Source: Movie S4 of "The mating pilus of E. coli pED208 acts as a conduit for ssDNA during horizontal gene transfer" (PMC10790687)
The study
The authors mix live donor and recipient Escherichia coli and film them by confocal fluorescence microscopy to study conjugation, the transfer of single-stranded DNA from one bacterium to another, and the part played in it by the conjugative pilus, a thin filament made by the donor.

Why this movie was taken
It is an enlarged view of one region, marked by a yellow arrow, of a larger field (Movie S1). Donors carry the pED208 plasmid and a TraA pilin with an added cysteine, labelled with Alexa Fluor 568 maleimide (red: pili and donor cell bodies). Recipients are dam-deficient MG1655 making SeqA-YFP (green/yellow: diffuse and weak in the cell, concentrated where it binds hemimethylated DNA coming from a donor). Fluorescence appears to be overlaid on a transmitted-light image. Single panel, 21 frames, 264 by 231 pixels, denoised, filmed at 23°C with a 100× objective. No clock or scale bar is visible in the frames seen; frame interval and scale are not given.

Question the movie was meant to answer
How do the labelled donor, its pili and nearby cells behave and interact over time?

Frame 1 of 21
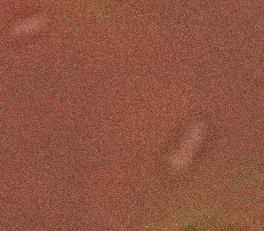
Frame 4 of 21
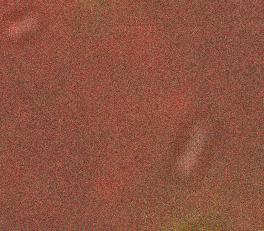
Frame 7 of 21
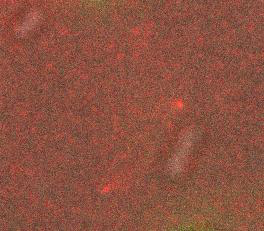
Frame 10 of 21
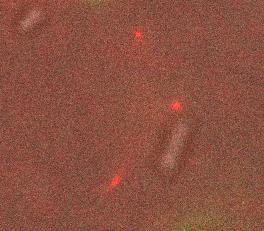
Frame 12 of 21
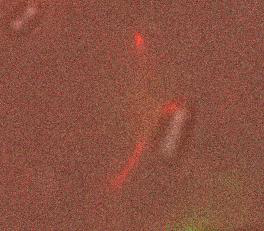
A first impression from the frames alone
The frame axis may be mainly depth, making this closer to one pass through a focal stack than a time-lapse. Frames show the TraA structures sharpening in order from outer ends to middle, then blurring at the ends, while the rods also gain and lose transmitted-light contrast. Earlier notes found the same single pass through focus in surface-bound cells of the wider field. Inference: successive frames may be successive depths with time passing between them. If so, the apparent growth, joining and shortening of pili is largely anatomy read slice by slice, and only the sideways swings and bends are dynamics. This would change how any distance, contact or retraction claim from the movie should be read.

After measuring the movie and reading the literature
Conjugation movie mostly steps through depth, not time
The movie said to show a bacterial pilus attaching and pulling in a cell was filmed while the focus moved steadily through the sample, so the apparent joining and shortening of the pilus may be a slanted structure seen slice by slice, although some cells really do move sideways.

The file that would settle this, z position and time for each frame, is not available, so a planned focal series cannot be separated from one-way focus drift. Either would mean that depth changes from frame to frame.

That depth does change is well supported. In the parent field, Movie S1, 68 of 75 immobile objects lose transmitted-light contrast steadily and 67 turn from bright to dark, with none doing the reverse. In the independent field S6, 56 of 61 fall and 1 rises. A stationary red speckle, probably dye on glass, comes into focus once at frames 7-8 of S1. Green SeqA foci rise and fall, and their brightest frame follows the optical inversion of their own cell (rho 0.72, n=90 in S1; 0.58, n=34 in S6). Timing of DNA arrival would not be expected to follow cell optics; focus would.

Some results weaken the picture. If moving and weak objects are kept, the pattern is far less clean: 124 of 433 invert in S1 and 63 of 927 in S6. Movie S5, which its legend describes in elapsed time, changes less than S1 and S6 over six evenly spaced frames, but not less than six consecutive frames of them, and has no transmitted light. It is only a weak control.

In the enlarged movie, one event, the filament sharpens from both ends towards the middle (rho 0.99 and 0.91 over nine rows each), and the green cell appears last, at frames 19-21. A tilted, tent-like structure would do this without growing or shrinking. That shape is inferred. How much of the shortening is geometry is untested.

Time also passes. The main rod turns about 43 degrees and moves about 20 px at constant length in frames 9-13, coming to meet a red tip; a second rod turns as well. Pulling by a pilus remains possible, as does free or tethered drift. The first reader is therefore right about the focal pass, and only partly shown right that growth and retraction are 'largely anatomy'.

The paper treats the frames as time and reports perfect focus. It blames individual losses of signal on cells leaving the plane, but not a shared sweep. PMC10790687 itself is the nearest known paper; what is new is the count across two fields and the focus order of this filament. Focus confounds are familiar, so this is a caution rather than a discovery. Red pili lying close to green foci at one depth is left untouched.

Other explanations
1. True time-lapse with slow one-way focus drift (0.2). For: live imaging in Methods; real motion; legends give times. Against: perfect focus stated, similar sweep in both fields of 21 frames. Same confound for reading S4.
2. Fixed focus, cells individually leaving the plane, as the authors say (0.03). Against: 68 of 75 and 56 of 61 immobile objects change the same way, 1 and 1 the other, and a static speckle layer sharpens once.
3. DNA arrival as the main cause of foci appearing in S1 and S6 (0.03). Against: 85% of 102 S1 foci rise and fall below 0.6 of peak and track cell focus. This does not say the foci are not transferred DNA, only that their appearance is not the moment of transfer.
4. Real pilus pulling on the rod as a partial contributor in S4 (0.3; compatible with a sweep). For: rod moves about 20 px towards the red tip in frames 9-13. Against: a second rod with no visible red also turns; donor body unseen; arm ends lost to defocus. Drifting or tethered motion is equally untested.
5. Denoising or display artefact (under 0.02). Against: grain is constant at about 11 and transmitted contrast shows the sweep separately from fluorescence.

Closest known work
PMC10790687 (opened; the source and nearest): same movies, read as events in time, with z-plane loss noted for individual cells. New here: the shared one-way focal sweep, counted in two fields, and the ends-to-middle focus order of the filament in S4. PMC5943362 (passages opened): focal position can be read from transmitted-light appearance of yeast; same principle, used for autofocus. PMC13463995 (passages opened): maleimide-labelled F pili, extension and retraction and transfer through extended pili cited as known; does not analyse these movies in the passages read. PMC12258729 (passages opened): accepts mating at a distance. PMC12117103 (opened, no matching passages). Six searches found no comment or correction; this covers open PMC titles and abstracts only. The primary F-pilus imaging papers were not opened.

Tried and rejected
Whole-field phase correlation gave near-zero drift but static painted arrows bias it; in arrow-free quadrants cumulative shift was 2-6 px in differing directions, affected by contrast inversion and moving cells. Speckle steps there were at most 0.4 px. Foci displacement (median 3 px) was too noisy to prove immobility, so I counted immobile transmitted-light objects instead. The first S6 immobile count (3 of 42) was discarded for the drawn box and a biased filter, and is reported. The S5 contrast from a check was re-run with matched sampling and weakened. Template matching of S4 in S1 (0.57) was not used. Lower-arm x at y=150 goes 143 to 126 to about 136 px over frames 11-19: a swing or a curved arm at changing depth, not separable. No 3D rendering: step unknown and arms moving. My scale estimates (about 0.06 um/px from the Fig S4 bar; step perhaps 0.15-0.2 um from an assumed axial response) are rough and carry no claim.

